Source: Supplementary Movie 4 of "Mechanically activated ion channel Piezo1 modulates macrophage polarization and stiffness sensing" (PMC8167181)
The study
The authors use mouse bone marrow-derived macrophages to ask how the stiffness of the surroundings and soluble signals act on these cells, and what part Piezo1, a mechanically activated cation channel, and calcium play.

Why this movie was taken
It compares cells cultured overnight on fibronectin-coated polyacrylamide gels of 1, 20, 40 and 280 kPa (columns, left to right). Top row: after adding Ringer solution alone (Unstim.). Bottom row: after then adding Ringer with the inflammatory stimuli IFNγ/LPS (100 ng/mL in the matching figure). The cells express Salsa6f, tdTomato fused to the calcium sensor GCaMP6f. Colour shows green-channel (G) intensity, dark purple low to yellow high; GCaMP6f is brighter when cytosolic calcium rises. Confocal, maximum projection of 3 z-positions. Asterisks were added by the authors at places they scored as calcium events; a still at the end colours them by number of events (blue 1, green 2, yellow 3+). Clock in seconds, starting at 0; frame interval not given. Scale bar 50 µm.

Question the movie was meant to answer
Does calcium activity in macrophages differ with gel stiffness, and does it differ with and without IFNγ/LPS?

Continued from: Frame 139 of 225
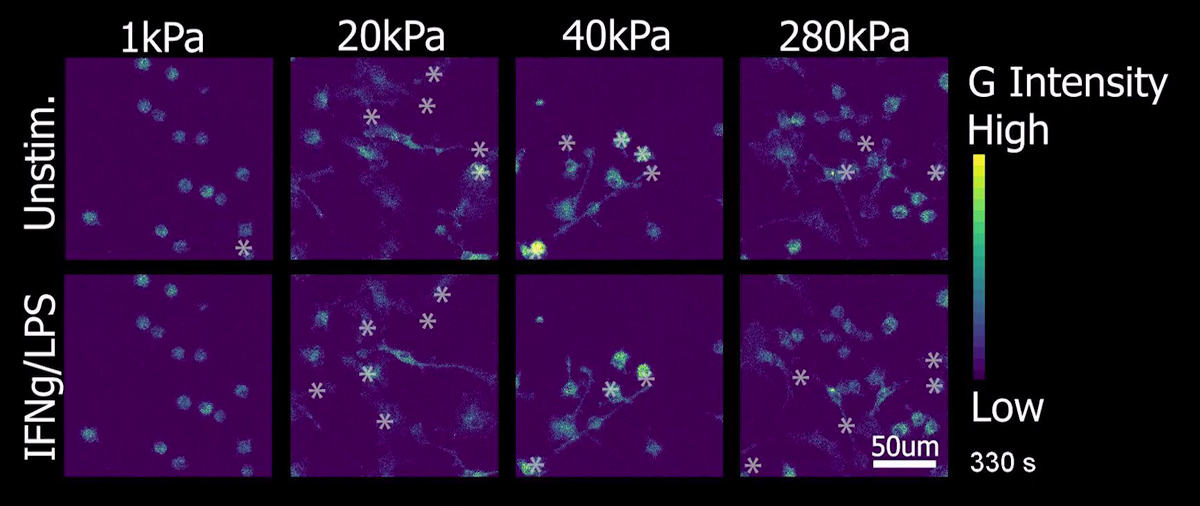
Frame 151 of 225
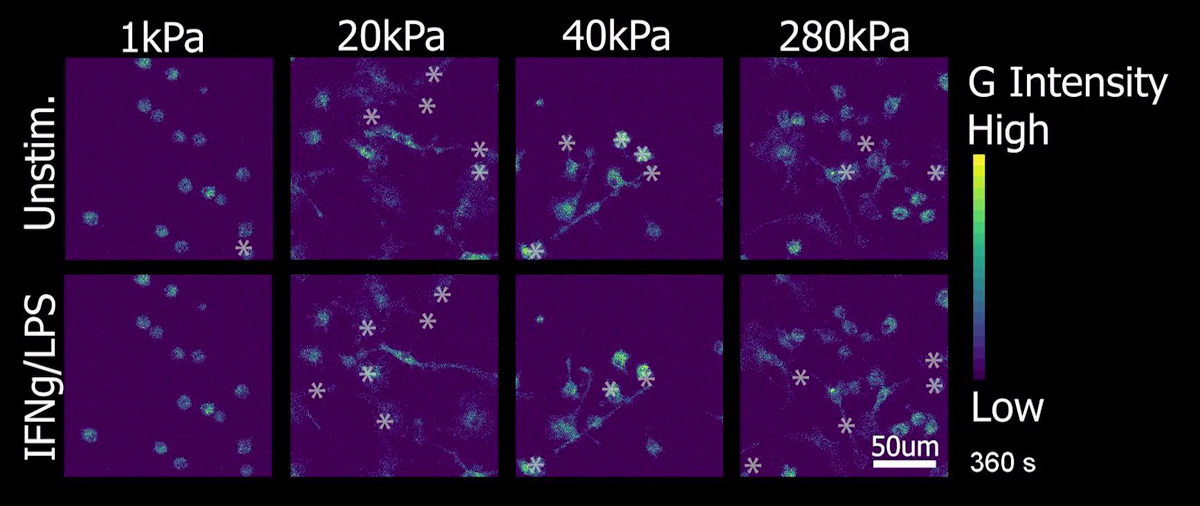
Two unstimulated macrophages now end their calcium transients at different speeds. The 40 kPa corner cell is still high at 330 s, about halfway down by 336 s and near baseline by 342-345 s, so pumps and store uptake removed its load within about 15 s of its source weakening. The thin 20 kPa cell peaks at 336 s, stays bright at one end, takes until about 345-348 s to fall by half and is only slightly above baseline by 360 s.

A thin sheet has much membrane for little cytoplasm and should clear calcium quickly, so the slower fade probably reflects continuing entry or release at that end. Repeated brief Piezo1 openings under local tension could do this, as could store release or slower pumping there. GCaMP6f releases calcium much faster than this, so the sensor does not set the pace.

Under IFNγ/LPS, the 40 kPa corner cell, which fired near 150 s, fires again: it rises by 342 s, peaks at 348 s and is near baseline by 357-360 s, about half as strongly as before. The previously repeatedly firing 40 kPa cell instead subsides to near its resting level. On 20 kPa the tip of the elongated cell brightens again at 342-348 s, and on 280 kPa a thin site beside an asterisk flickers up at 339-345 s. The 1 kPa cells stay quiet.

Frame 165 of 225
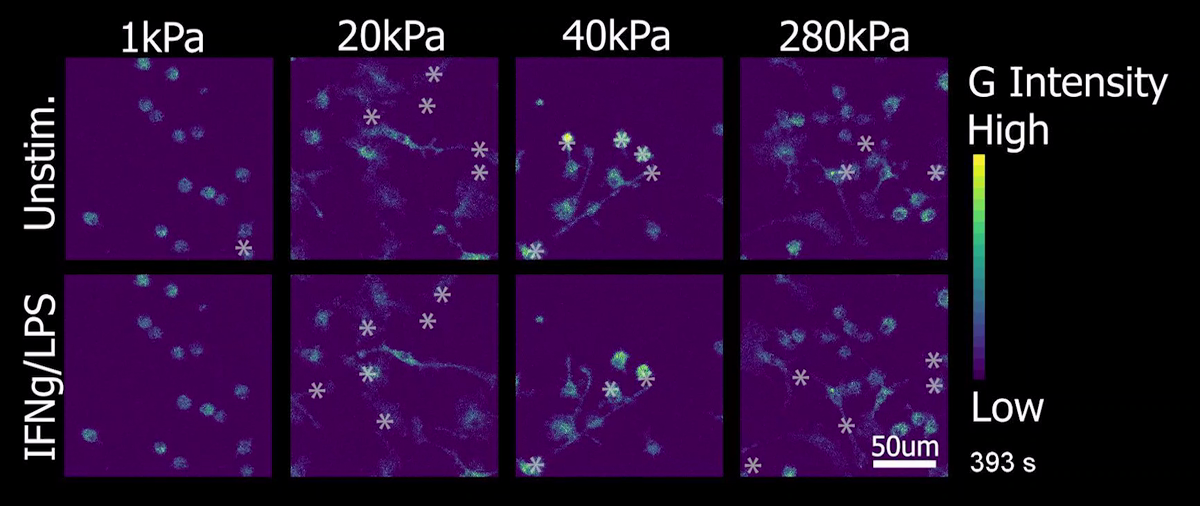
A macrophage on 40 kPa without stimulation now confines a strong calcium rise to what looks like the tip of a short process. The asterisked spot is indistinguishable from background through 381 s, near the top of the scale by 387 s and still there at 393 s, while the cell body just below it stays at baseline. As with the tip event near 156 s, calcium probably enters or is released at the end itself; the narrow connection and local buffering and pumping would keep it from reaching the body. A tip has little cytoplasm, so a few open channels could raise its calcium steeply. Piezo1 opening under adhesive tension is plausible, but local store release, or a small separate cell or fragment, cannot be excluded.

Under IFNγ/LPS, the repeatedly firing 40 kPa cell rises modestly and slowly for a third time, from about 363 s to a peak near 378 s, and settles again by 393 s. On 280 kPa, the edge cell that fired near 258 s brightens a second time, more weakly and slowly, around 366-384 s. A thin end on 20 kPa also brightens briefly at 381-387 s. So repeat firing occurs on all three stiff gels under the stimuli here, while 1 kPa stays quiet.

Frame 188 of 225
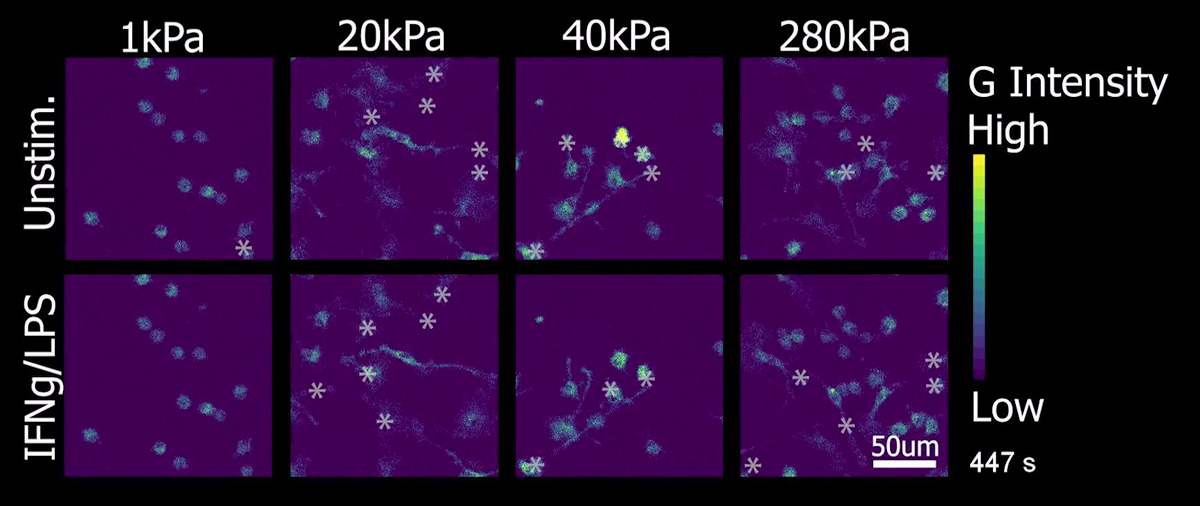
Unstimulated macrophages on 40 kPa are now signalling in turn, on very different time courses. The putative process tip keeps its calcium high for over 40 s, with a partial dip near 420 s, is still bright at 429 s, then falls through 438 s and is nearly at background by 447 s. At 405-411 s the signal briefly extends from the tip down the thin stalk towards the cell body, which itself stays at baseline. That brief extension favours a real process over a separate cell or fragment, and the long signal implies continued or repeated entry, or local store release, at the tip.

Meanwhile the bright cell nearest the uppermost one rises modestly from 408 s, peaks near 423 s and recovers by 438-441 s. The uppermost cell, still at baseline then, flares by 447 s, its third transient after about 138 and 273 s. Such uneven spacing suggests irregular triggering rather than a strict clock. A signal passed between these neighbours is possible, but earlier they fired apart.

With IFNγ/LPS, a thin asterisked site on 280 kPa fires clearly: it rises from 426 s, peaks at 432 s at about half again its resting signal and is nearly back by 438 s. The 40 kPa cell that fired repeatedly settles. Cells on 1 kPa remain quiet, so late activity spans 40 and 280 kPa.

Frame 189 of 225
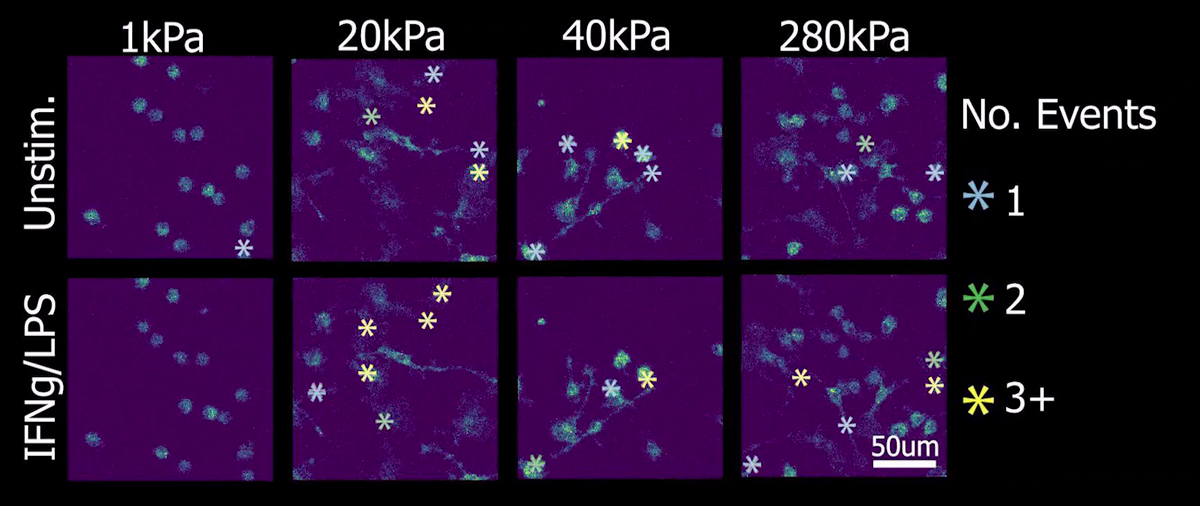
Macrophages on 20, 40 and 280 kPa fire far more calcium transients than those on 1 kPa, by the authors' count in this closing still. Without stimulation, 1 kPa has one active site with one event, against five sites on 20 kPa, five on 40 kPa and three on 280 kPa. This looks more like a threshold than a steady rise with stiffness, as expected if cells need enough resistance to build local tension that opens Piezo1, though the channel is not tested here.

Several scores match transients seen in the movie. The uppermost 40 kPa cell scores 3+ for its three transients, and the thin 20 kPa end that fired near 18, 102 and 195 s also scores 3+. Under IFNγ/LPS the 40 kPa corner cell scores two, for about 150 and 348 s. Events on 20 and 280 kPa are mostly small and local, in thin cytoplasm, while those on 40 kPa are larger.

With IFNγ/LPS, sites with three or more events increase on 20 kPa (two to four) and 280 kPa (none to two), but not on 40 kPa. The stimuli may therefore raise activity on some stiff gels, but one field each is weak evidence. The 1 kPa field scores zero, and its still shows slightly shifted cells that differ from the panel played in the movie, so that stimulated recording was apparently never shown. The still has no clock, so dim cells do not show recovery.

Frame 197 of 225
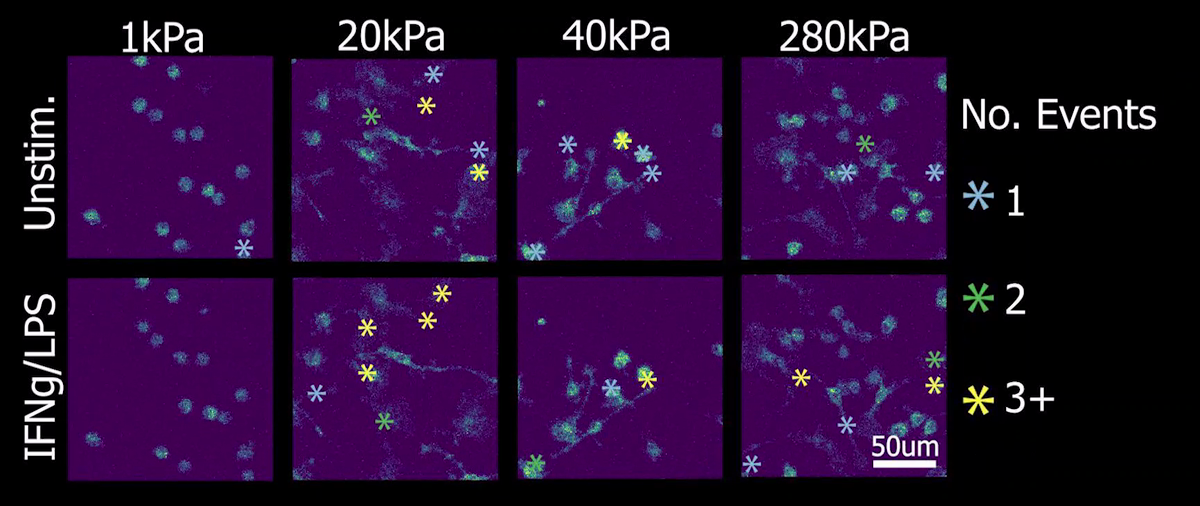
The macrophages show no new calcium activity, because the closing still holds one moment while the event scores settle into their final colours. The scores now read clearly enough to total. Counting each 3+ site as three, unstimulated cells fired at least 1, 10, 7 and 4 times on 1, 20, 40 and 280 kPa, and cells with IFNγ/LPS at least 0, 15, 6 and 10. The 1 kPa field holds about 14 cells, so its near-silence is not for lack of cells. Low tension in these round cells, leaving Piezo1 mostly shut, would fit, though stiffness may also alter calcium stores or channel amounts; in other work with bone marrow-derived macrophages, stiffer gels raised Piezo1 expression (PMC11294424).

Sites with two or more events rise from three to five on 20 kPa, one to two on 40 kPa and one to three on 280 kPa. More repeats without scored activity on 1 kPa suggest that IFNγ/LPS may boost activity only where the gel already permits it. One field per condition cannot establish this, and the stimulated 1 kPa recording behind the zero was not played.

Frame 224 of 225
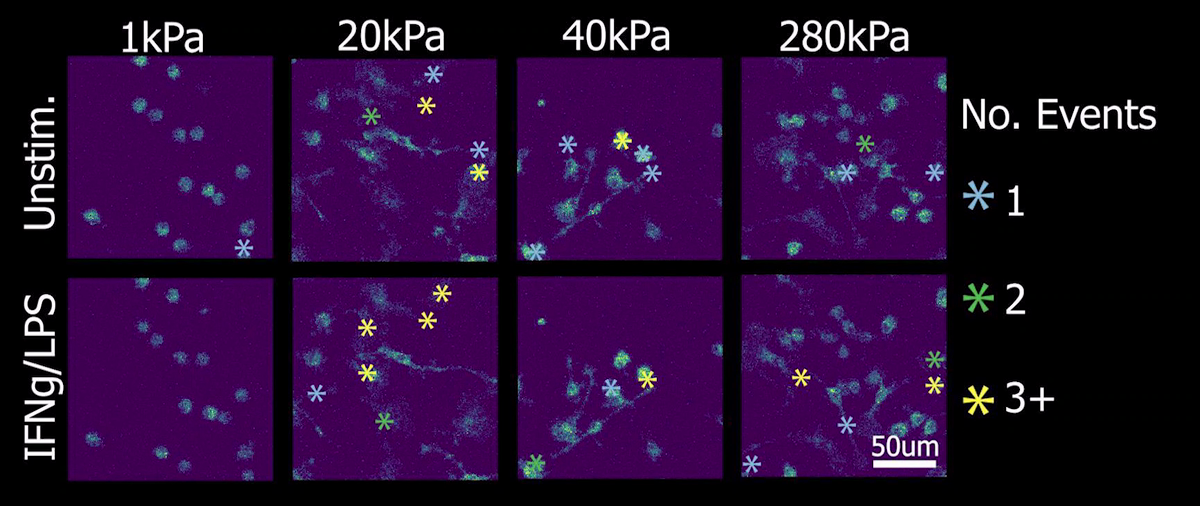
The macrophages show no further calcium activity because the same closing still is held, so the scored totals stand and nothing new can be said about timing or recovery.

Comparing scored positions between rows shows that active sites partly persist and partly change. On 20 kPa, two matching sites rise from one and two events to 3+, and one stays at 3+. On 40 kPa, the corner cell goes from one to two and the bright cell beside the uppermost one goes from one to 3+; on 280 kPa, an edge cell also rises from one to 3+. But other sites on 20 and 280 kPa become active only with the stimuli, while the uppermost 40 kPa cell, 3+ before, and two edge sites on 20 kPa have no score afterwards. A boost to already active cells fits some of these changes, but irregular triggering would shuffle activity even without a drug effect.

The sturdier result is that calcium transients without stimulation are rare on 1 kPa and commoner on all three stiffer gels. Tension-gated Piezo1 entry is a plausible cause, but testing it needs channel loss or block, and replicate fields are needed to judge IFNγ/LPS.

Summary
Macrophages on stiff gels pull against resistance, which may raise tension near adhesions and make Piezo1 opening more likely; pumps and stores then clear the calcium. Early activity was small and local: a thin cell end on unstimulated 20 kPa brightened near 18, 102 and 195 s, a 280 kPa cell fired at about 33-54 s, and a thin 20 kPa edge cell with IFNγ/LPS fired near 111 and 135 s. From 132 s, single cells on 40 kPa fired strong whole-cell transients, and a process tip flashed at 150-168 s. A thin 20 kPa cell with IFNγ/LPS fired at 213-231 s. One round 1 kPa cell rose strongly at 222-249 s after a local start near 207 s. Later came repeats in single cells (uppermost unstimulated 40 kPa cell near 138, 273 and 447 s; IFNγ/LPS corner cell near 150 and 348 s), a large 40 kPa transient (318-342 s), an unstimulated 20 kPa cell (327-360 s), and a putative 40 kPa tip signal (387-438 s). On 280 kPa, clear but smaller events came near 228 s without stimulation and near 258 and 432 s with IFNγ/LPS. Most cells, including most neighbours of firing cells, stayed at baseline.

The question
Partly. Calcium activity differs between the softest gel and the rest: by the authors' closing scores (frames 189-224; 3+ counted as three), unstimulated cells fired at least 1, 10, 7 and 4 times on 1, 20, 40 and 280 kPa, and IFNγ/LPS cells at least 0, 15, 6 and 10. Many of these events can be seen in frames 1-188, strong and cell-wide on 40 kPa, mostly small and in thin cytoplasm on 20 and 280 kPa. Activity does not climb steadily with stiffness. IFNγ/LPS accompanies more events on 20 and 280 kPa but not on 40 kPa, so its effect is unresolved with one field each. The two 1 kPa panels match down to their noise and show the same flash (frames 93-106), so the movie plays one recording twice; the stimulated 1 kPa field appears only in the still. Nothing here tests Piezo1. In the same study's siRNA movie, the authors' scores total 14 events without stimulation with either control or Piezo1 siRNA, and 30 against 11 with IFNγ/LPS. That hints that Piezo1 matters for the response to IFNγ/LPS more than for every spontaneous transient, again from one field each.

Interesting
First, calcium can stay confined to process tips (within about 20 µm of the end at 150-168 s; 387-438 s, when the signal briefly entered the stalk but not the body). Tips may be sites where adhesion and traction open channels; in other cells Piezo1 flickers cluster near force-producing adhesions (PMC6685976). I am fairly sure of the confinement, less of the cause. Test with tdTomato ratio imaging, traction maps and tagged Piezo1, with and without external calcium.

Second, transients last from several seconds to over 40 s, and one process end on 20 kPa with IFNγ/LPS stayed bright for about 95 s (180-275 s). Brief entry and entry prolonged by store release may be different modes. The range is clear; the cause is a guess. Test by emptying stores with thapsigargin, removing external calcium and deleting Piezo1.

Third, the round 1 kPa cell began with a local spot and then reached the top of the scale, so softness may lower event frequency without limiting size. Confidence is low: one cell, no ratio. In the same study's Yoda1 movie, cells on 1 kPa barely respond to 300 nM but respond strongly to 5 µM, while stiffer gels respond to both. If that reflects Piezo1, soft-gel cells hold the channel but are harder to activate; lower channel amounts are an alternative. Test with Piezo1 deletion and channel counts on soft and stiff gels.

